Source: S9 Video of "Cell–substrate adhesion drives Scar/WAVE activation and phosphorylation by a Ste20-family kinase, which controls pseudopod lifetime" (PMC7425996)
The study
The authors examine phosphorylation of Scar/WAVE, part of a protein complex that promotes actin assembly through Arp2/3, in Dictyostelium and mammalian cells, and test what altering the phosphorylated sites does to cell protrusions and migration.

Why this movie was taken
In Dictyostelium lacking Scar, the related protein WASP can take over some of its work, so mutant Scar was tested in cells without either. In the scar-tet/wasp- line, WASP is absent and native Scar is made only with doxycycline, which was withdrawn about 48 h beforehand. Four panels, top to bottom: Scar-/WASP- (no added Scar); the same line expressing wild-type Scar; S8A Scar (eight serines changed to alanine, cannot be phosphorylated there); S8D Scar (the same serines changed to aspartate, mimicking phosphorylation). Cells are under agarose in a folate (attractant) gradient; its direction is not marked. Differential interference contrast, greyscale, no fluorescent marker. One frame per 2 s; clock (min:s) 00:00 to 04:58. Scale bar 10 µm.

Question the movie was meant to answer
How do cell shape, protrusions and movement compare among cells with no Scar, wild-type Scar, S8A Scar and S8D Scar when WASP is absent?

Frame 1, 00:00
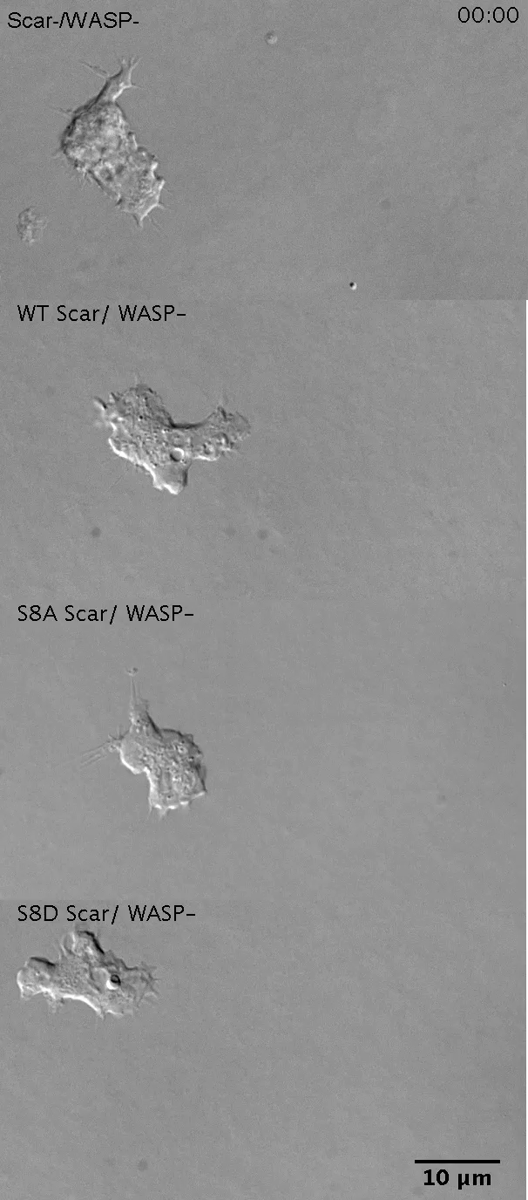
These are Dictyostelium amoebae squeezed under agarose, where folate acting through a G-protein-coupled receptor biases where they protrude. Normally, active Rac switches on the Scar/WAVE complex at the leading membrane; Scar activates Arp2/3, and the branched actin it nucleates pushes out a broad pseudopod while myosin II draws in the rear. WASP can partly replace missing Scar, so removing both asks what the cell can do without either activator, and whether Scar that cannot be phosphorylated (S8A) or mimics phosphorylation (S8D) restores protrusion equally well.

At the start, the Scar-/WASP- cell is elongated but bears narrow spikes at both ends and no obvious broad pseudopod. The spikes are probably filopodia, which formins and Ena/VASP can build, though some could be retraction fibres. The wild-type Scar cell has several lobes, including a smooth, organelle-free one whose exclusion of granules suggests a dense actin network, as in a pseudopod. The S8A cell has a compact body with long thin processes on one side, perhaps a tethered rear, and a blunter opposite margin. The S8D cell is lobed and fringed with short spikes. A single frame cannot show which edges are advancing, so speed and persistence remain open.

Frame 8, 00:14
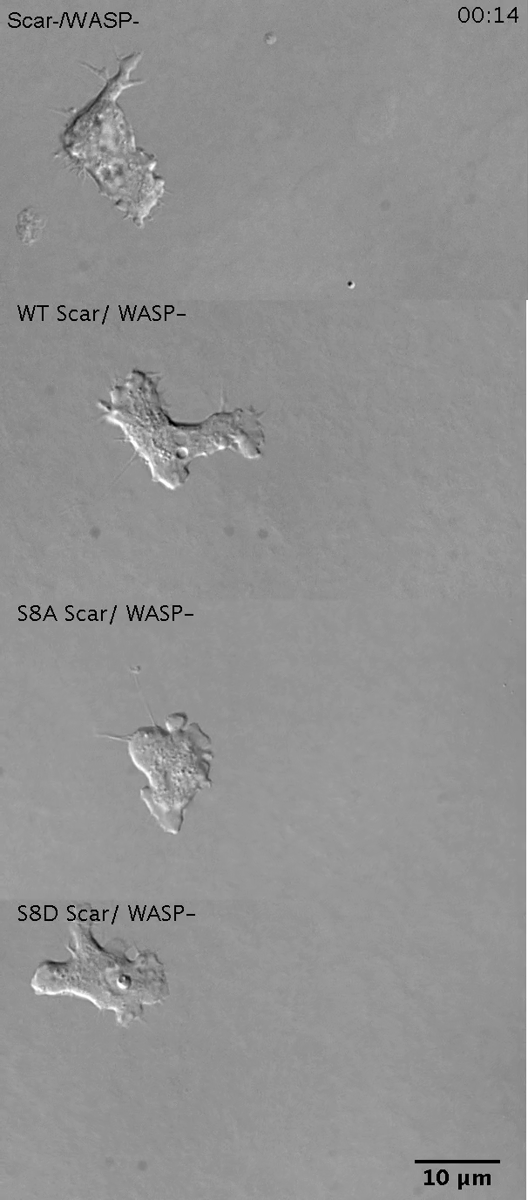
All three Scar-expressing cells are remodelling their edges within seconds, while the Scar-/WASP- cell keeps nearly the same outline and its spikes, as expected if it has little branched-actin assembly to drive broad protrusions.

The S8A cell changes most. Its upper process collapses into the body within about 4 s, leaving a thin thread to a spot on the substrate, and its side fibres shorten. This supports the tethered-rear reading, with myosin II probably pulling the rear free. A smooth, granule-free pseudopod meanwhile advances 2–3 µm from the opposite end. Small rounded lobes also appear along the upper and outer margins; they may be pressure-driven blebs or small Arp2/3-driven protrusions, which DIC cannot separate.

The wild-type cell pushes its side lobe out by nearly 2 µm, thinning the neck behind it. The S8D cell draws in one end as broader lobes fill in between spikes opposite, so phosphomimetic Scar is probably active too. Fourteen seconds is too short to rank them.

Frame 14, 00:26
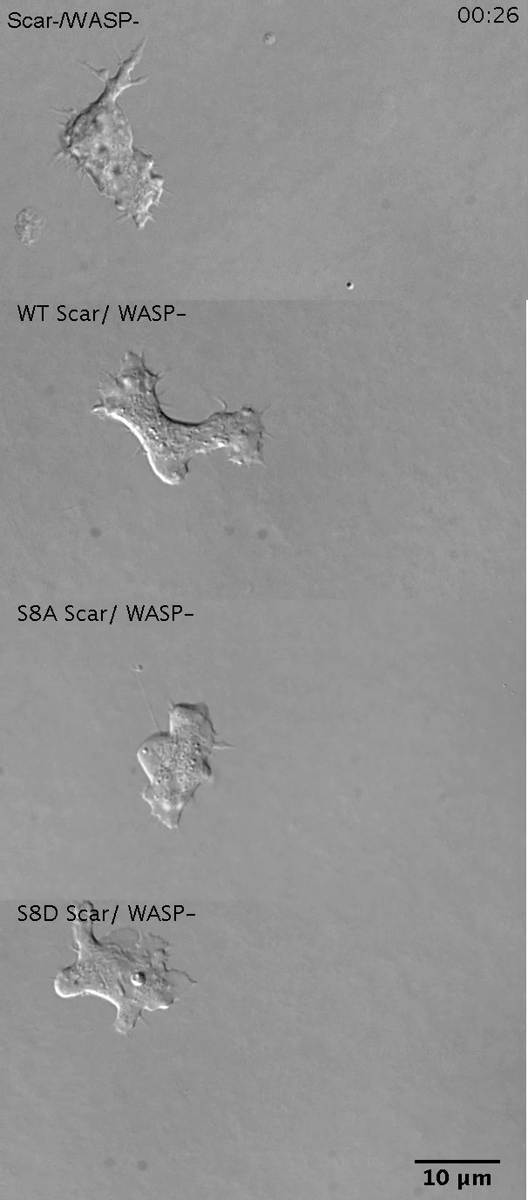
The Scar-expressing cells are still pushing out broad fronts, now in competition with one another. In the S8A cell, one small rounded lobe beside the tether widens over about 10 s into a smooth, granule-poor protrusion 4–5 µm across, while the earlier pseudopod at the opposite end stalls and draws back slightly. Such sustained spreading suggests Arp2/3-driven growth more than a brief bleb, though a bleb could have started it. The side once read as a tethered rear can therefore protrude, so polarity there was not fixed.

The S8D cell spreads a thin, spiky sheet 2–3 µm outward while its blunt opposite lobe retreats similarly and its large vesicle shifts forward. This looks like coordinated front extension and probably myosin-driven rear retraction.

The wild-type cell extends its spiky upper lobe about 2 µm, but its side lobe stalls. The Scar-/WASP- cell lengthens only its narrow, spiked process, with little body movement, consistent with filopodia-type growth without Scar or WASP.

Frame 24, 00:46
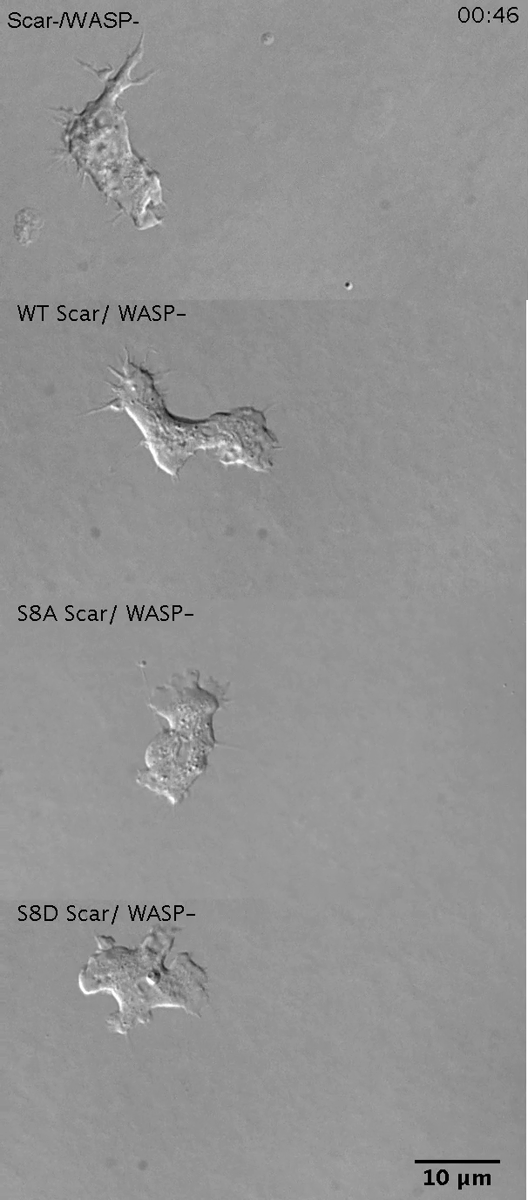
The Scar-expressing cells are resolving the competition between protrusions, each keeping some and withdrawing others. The S8A cell now has a clear axis: its newer front advances about 3 µm over the substrate and the original pseudopod's end retracts 2–2.5 µm, so the tethered side has become the front. That front changes from a smooth lobe to a ruffled, spiked sheet, which favours sustained actin assembly over a passive bleb.

The S8D cell splits its sheet into lobes separated by a cleft, and the outer one gains 1–2 µm. Its blunt opposite end pulls in 2–2.5 µm and its narrow upper arm collapses mostly within the last 4 s, probably through myosin II contraction once adhesion gives way.

The wild-type cell reverses its upper lobe, which narrows to a spiky remnant, probably with retraction fibres, while the opposite lobe gains about 1.5 µm.

The Scar-/WASP- cell stays in place. Its lower end becomes blunter and smoother, probably as a thin web between spikes. A bleb is less likely, because cells lacking both proteins rarely bleb [PMC5800805], and no broad pseudopod spreads.

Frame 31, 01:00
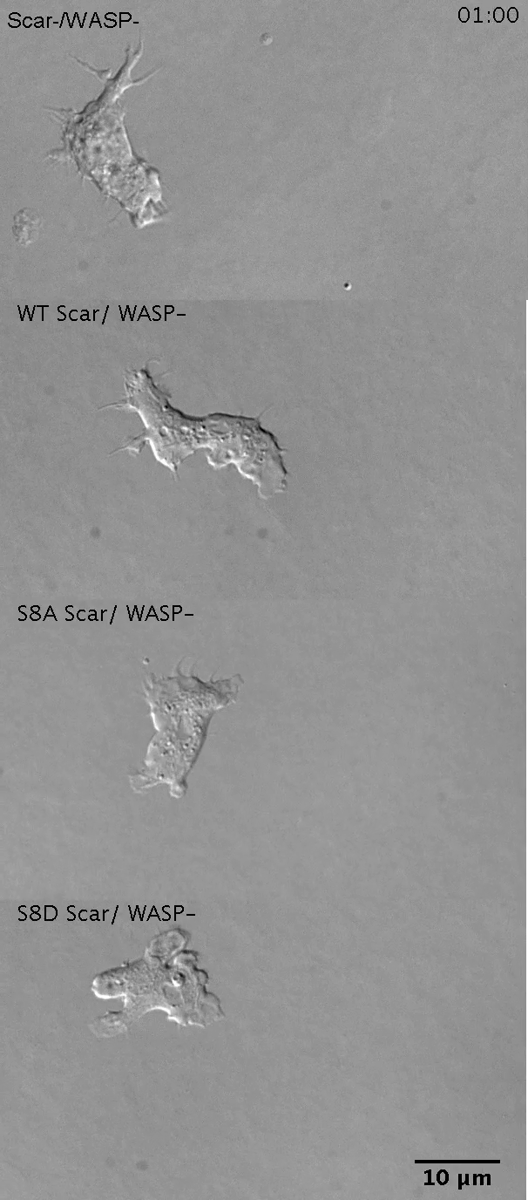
The cells with Scar are now converting competing protrusions into a working front and a withdrawing rear. The wild-type cell shows this best: its leading lobe bends and extends a smooth tip about 3 µm, while the opposite spiky arm shortens by just over 1 µm, leaving thin fibres attached behind. The neck between them fills out, so cytoplasm is probably being drawn forward as myosin II contracts the rear.

The S8A cell keeps its reversed axis. Its front flares sideways, one corner gaining about 1 µm, as the body behind narrows. The rear is not silent: by about 00:54 a thin flap spreads about 1.5 µm sideways from it, probably a small actin-driven protrusion, beside a rounded knob that could be a small bleb or a retracting tip.

The S8D cell advances a scalloped edge about 1.5 µm, its large vesicle follows, and its blunt rear retracts. Yet a separate upper lobe rounds out and a thin flap spreads backward, so protrusion is active but divided.

The Scar-/WASP- cell only rearranges its spikes, still without a broad pseudopod or translocation.

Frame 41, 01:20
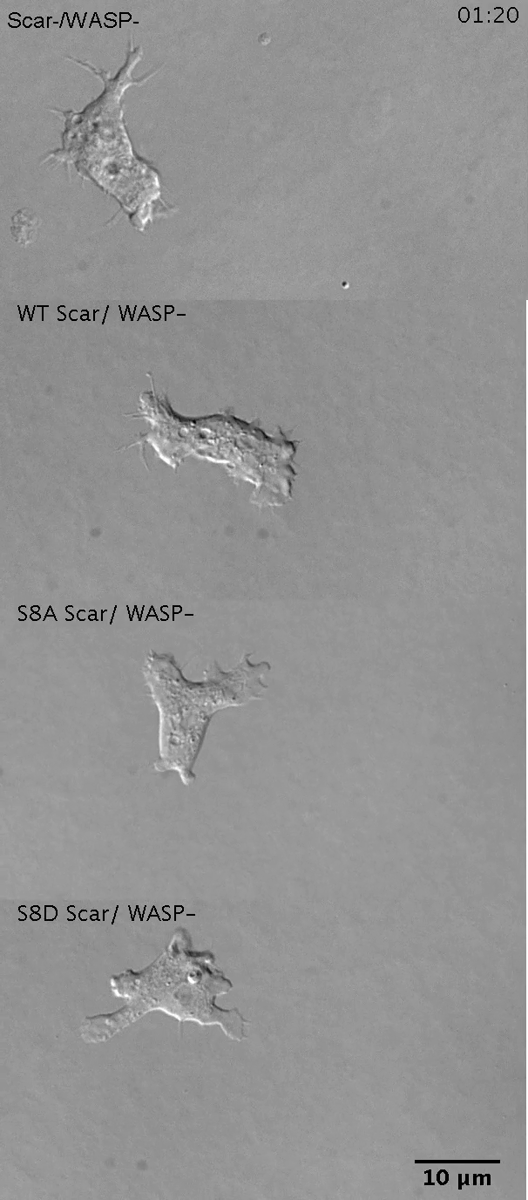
The three Scar-expressing cells now differ in how protrusion is coordinated. The wild-type cell consolidates one front: its narrow leading tip broadens into a blunt, spiked margin that gains only about 1 µm, while the opposite arm withdraws 2–3 µm. The cell therefore shortens as rear contraction, probably by myosin II, catches up with a slow front.

The S8A cell splits its front instead. One corner grows almost 3 µm into a ruffled arm, while the margin between it and the other corner draws in, leaving a Y-shaped cell. Its rear flap lasts until about 01:12 and is then mostly reabsorbed, so that competing protrusion fails, although the small knob persists.

The S8D cell pulls in its blunt rear about 2 µm and its upper lobe shrinks, but two arms extend in nearly opposite directions, including the former backward flap. Such divided pushing probably limits net travel.

The Scar-/WASP- cell shifts a few spikes without translocating, so its defect looks sustained. With one cell per condition, these differences may simply reflect individual variation.

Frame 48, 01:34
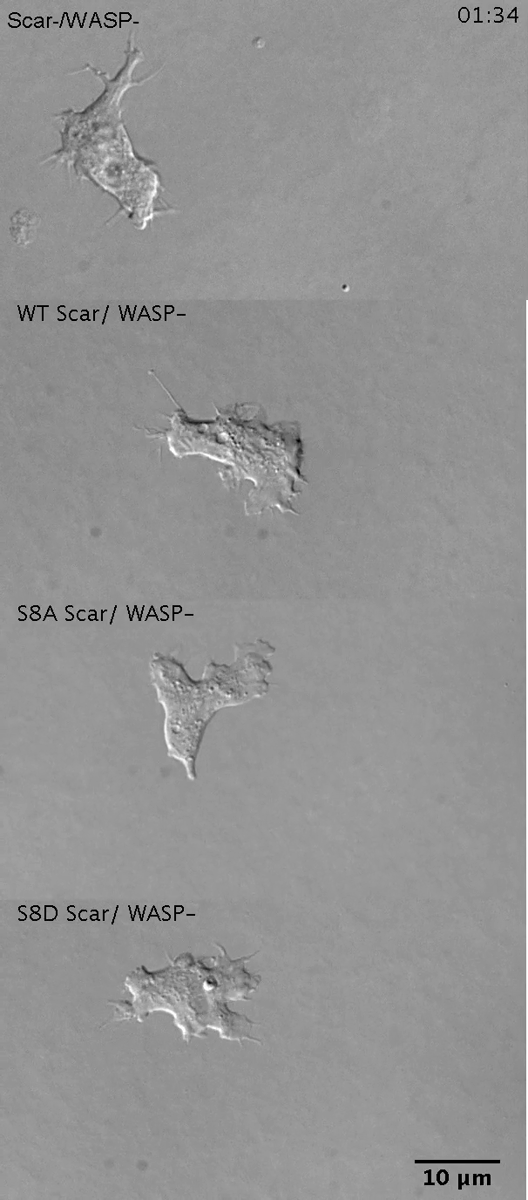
The Scar-expressing cells are now clearing away old protrusions and concentrating growth on one side. The S8D cell shows this best: its backward arm holds until about 01:28, then shortens 3–4 µm, mostly within 4 s, leaving a spiky stub. Such a delayed, rapid collapse suggests that adhesion yielded to myosin II tension. Its upper lobe sinks as a spiked margin beside the large vesicle spreads about 3 µm, so the divided pushing noted earlier was temporary.

The wild-type cell draws its rear in about 3 µm while its front gains only about 1 µm. The tip of one rear fibre stays in place as the body withdraws, identifying it as a retraction fibre. Thin new flaps along both flanks probably reflect fresh Arp2/3-driven actin assembly, so protrusion is less confined to the front.

The S8A cell thickens its ruffled arm and tapers its knobbed rear to a point, but stays forked. The Scar-/WASP- cell still only adjusts its spikes.

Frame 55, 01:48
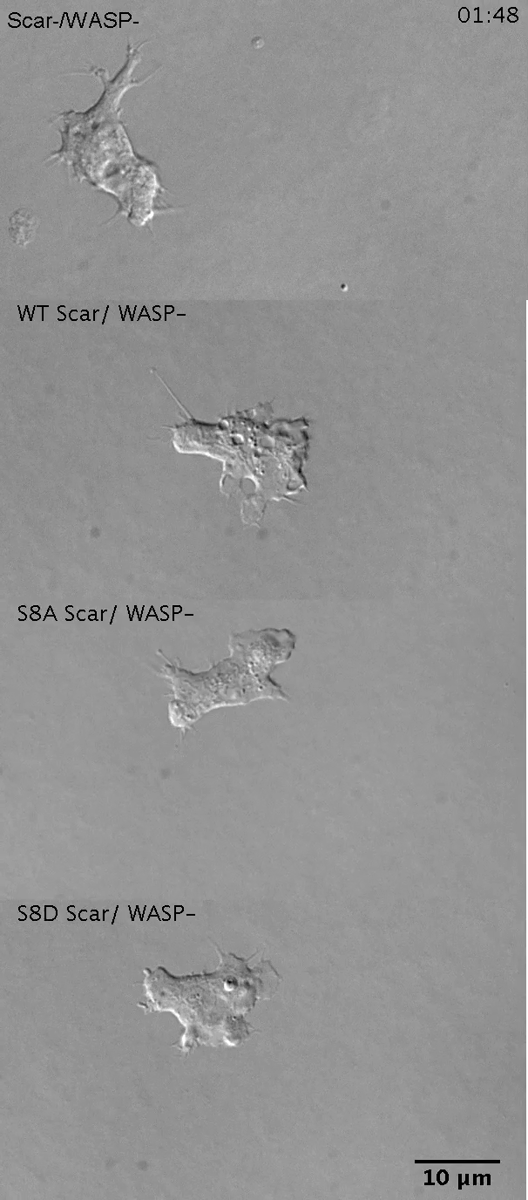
The S8A cell resolves its Y shape into a single front-rear axis. Its tapered rear withdraws about 5 µm, fastest in the first 4–6 s and then ever more slowly, and briefly leaves a thin thread. This fits myosin II contraction after an adhesion gives way, slowing as the rear shortens. The ruffled arm advances about 2 µm and develops a smooth, rounded edge, which could be a folded ruffle or a small bleb added to Scar-driven actin growth. The opposite corner of the former Y narrows and trails spikes, probably retraction fibres.

The S8D cell also reabsorbs its backward stub, drawing that side in by about 2 µm. A thin sheet beside the large vesicle spreads about 2 µm, while the separate forward arm shortens into a rounded lobe, further concentrating protrusion.

The wild-type cell advances its front by less than 1 µm as its rear follows. Its flank flap narrows to a small lobe and, with a second flap beside it, closes round an open notch, leaving a gap outside the cell that resembles a vacuole.

The Scar-/WASP- cell slightly rounds its lower end without travelling.

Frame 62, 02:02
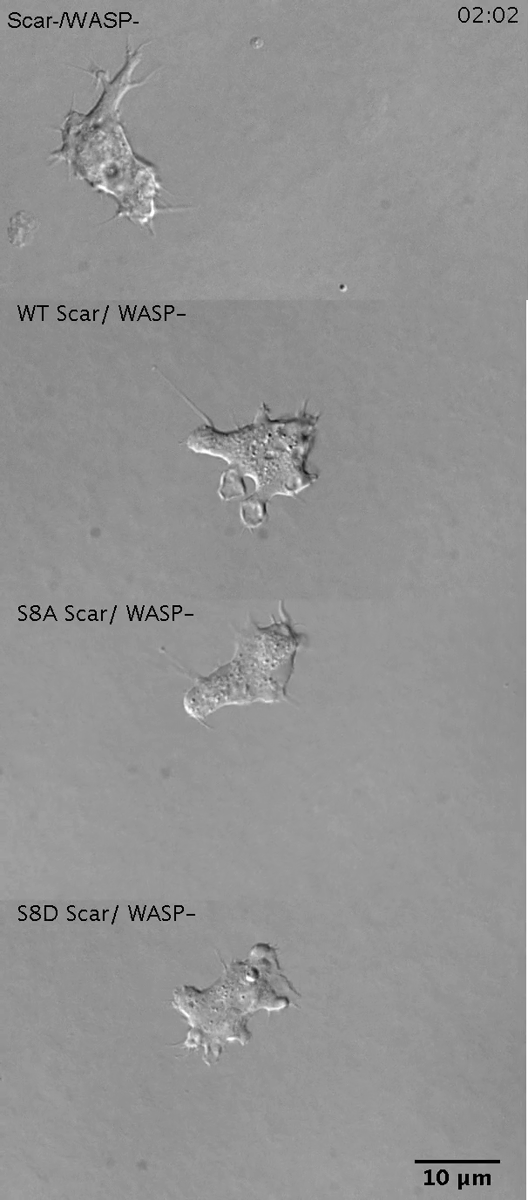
The three Scar-expressing cells are now moving their rears forward behind active fronts. The S8D cell's rear withdraws 3–4 µm, its vesicle shifts forward about 2–3 µm and its front splits into rounded lobes with trailing spikes. Contraction, probably by myosin II, is therefore coupled to real body movement, although small spiked lobes persist along its side.

The S8A cell retracts its spiky rear corner onto a thread anchored at the very spot on the substrate that held its tether at 00:00. The cell had spread back over that site, so the attachment probably lasted throughout. Its smooth front breaks into spikes within seconds, making a bleb less likely there. From about 01:58 a thin, granule-poor sheet fills the notch between the front and its lower corner, new growth that is probably Arp2/3-driven.

The wild-type cell gains up to about 1 µm in front and nearly 2 µm at the rear, while its flank flaps round up on narrow necks on either side of the gap.

The Scar-/WASP- cell stays put; a round internal vacuole becomes clearer, perhaps contractile.

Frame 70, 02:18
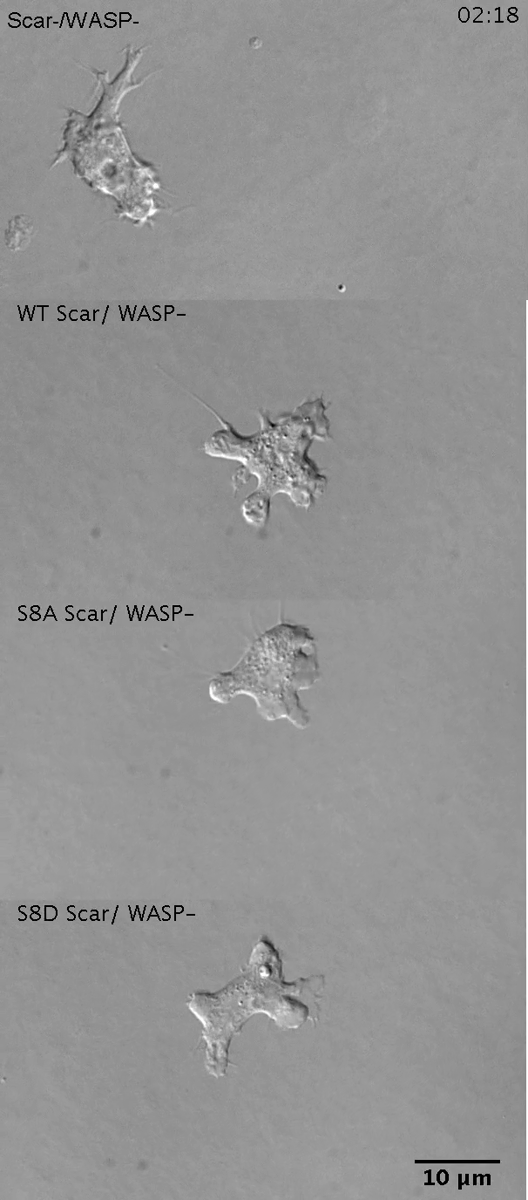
The Scar-expressing cells keep moving their rears up but divide their fronts again. The S8A cell's rear advances about 3 µm and rounds into a knob on a narrowing neck, probably under myosin II contraction. Small lobes appear along its refilled notch from about 02:08 and merge into a broad ruffled sheet, as expected if Arp2/3 is active along the whole margin. The lower front corner grows about 4 µm, so the cell again pushes in two directions.

The S8D cell extends a spiked side sheet about 3 µm, while its rear side lobes merge into a lengthening arm. The waist thins between these pulls, so the earlier consolidation was temporary.

The wild-type cell splits its leading margin into lobes as its rear gains about 2 µm. One flank flap crumples and opens the enclosed gap; granules enter the other flap, so cytoplasm flows into what began as a granule-free protrusion.

The Scar-/WASP- cell still does not translocate.

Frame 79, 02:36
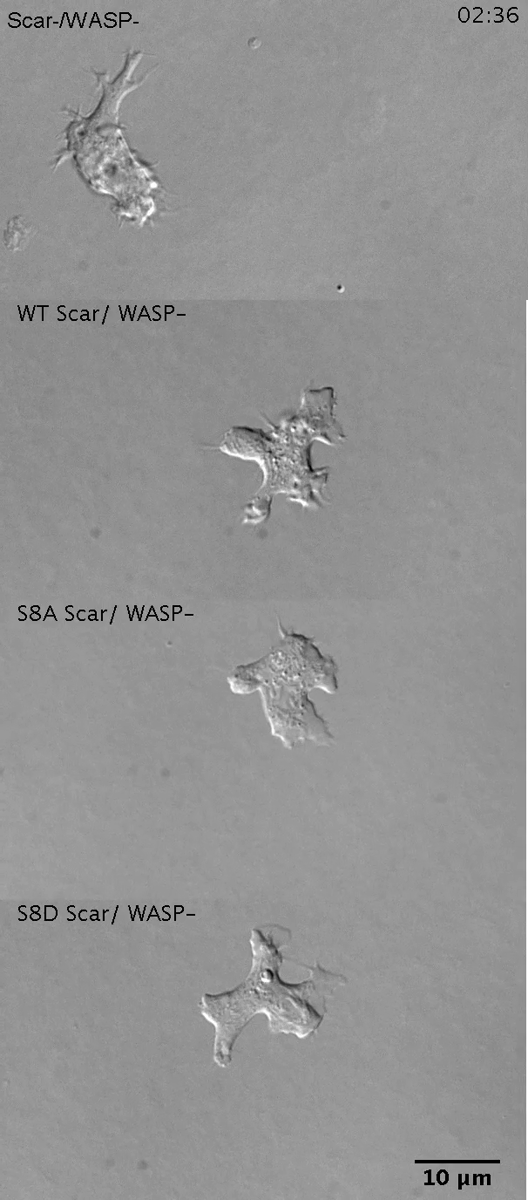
The S8A cell makes its lower corner a second broad front. The narrow corner widens into a thin sheet that advances about 3 µm, largely by 02:28, while the ruffled flank pushes out a lobe about 2 µm and a deep cleft separates the two. The knobbed rear follows by about 1.5 µm, so splitting the front has not stopped net movement. Non-phosphorylatable Scar therefore still supports vigorous spreading, probably through Arp2/3.

The wild-type cell extends its upper front lobe 1–2 µm as its rear follows. Its long rear fibre, anchored at one spot since about 01:20 and stretched to roughly 11 µm, lets go at about 02:28, swings free and is reabsorbed by 02:36, so adhesion had held it for over a minute. The crumpled flank flap is also reabsorbed, while the other flap shrinks with its tip nearly fixed, suggesting that adhesion holds it too.

The S8D cell prunes protrusions: its upper lobe narrows, its spiked side sheet collapses to trailing threads, and its rear arm thins and shortens by about 1 µm. The neighbouring ruffled lobe gains 1–2 µm, so competition again favours one side.

The Scar-/WASP- cell still holds its position and spiked outline.

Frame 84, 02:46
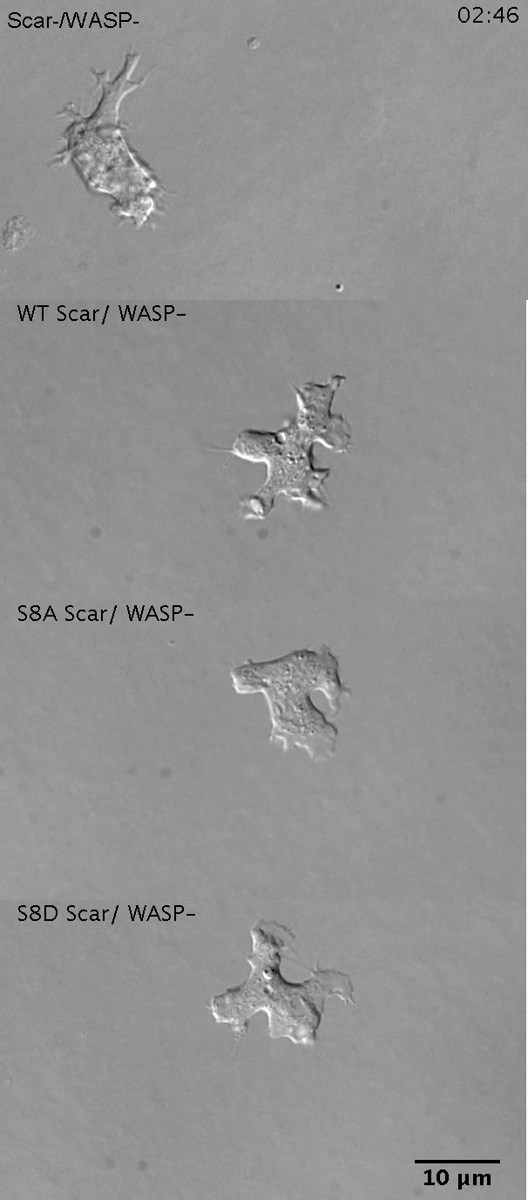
The Scar-expressing cells are reopening protrusions as they withdraw others. The S8D cell collapses its rear arm by about 4 µm, mostly after 02:38, leaving a thread to the arm's old tip, as expected if adhesion yields to myosin II tension. Meanwhile thin sheets spread from its upper lobe and its side arm. The side sheet read last time as collapsed refills among its threads into a rounded, granule-poor flap, so that retreat was not final. Phosphomimetic Scar probably still drives Arp2/3 assembly at several sites at once.

The wild-type cell rounds out a small front corner into a thin, ruffled sheet and extends its upper lobe to a narrow tip, each by about 1 µm. Its rear follows by about 1 µm, drawing away from a second, shorter retraction fibre, 4–5 µm long, whose tip stays nearly fixed.

The S8A cell folds in its spiked upper margin by about 2 µm, while both fronts gain about 1 µm and the cleft between them deepens. Its knobbed rear barely moves.

The Scar-/WASP- cell remains in place without a broad pseudopod.

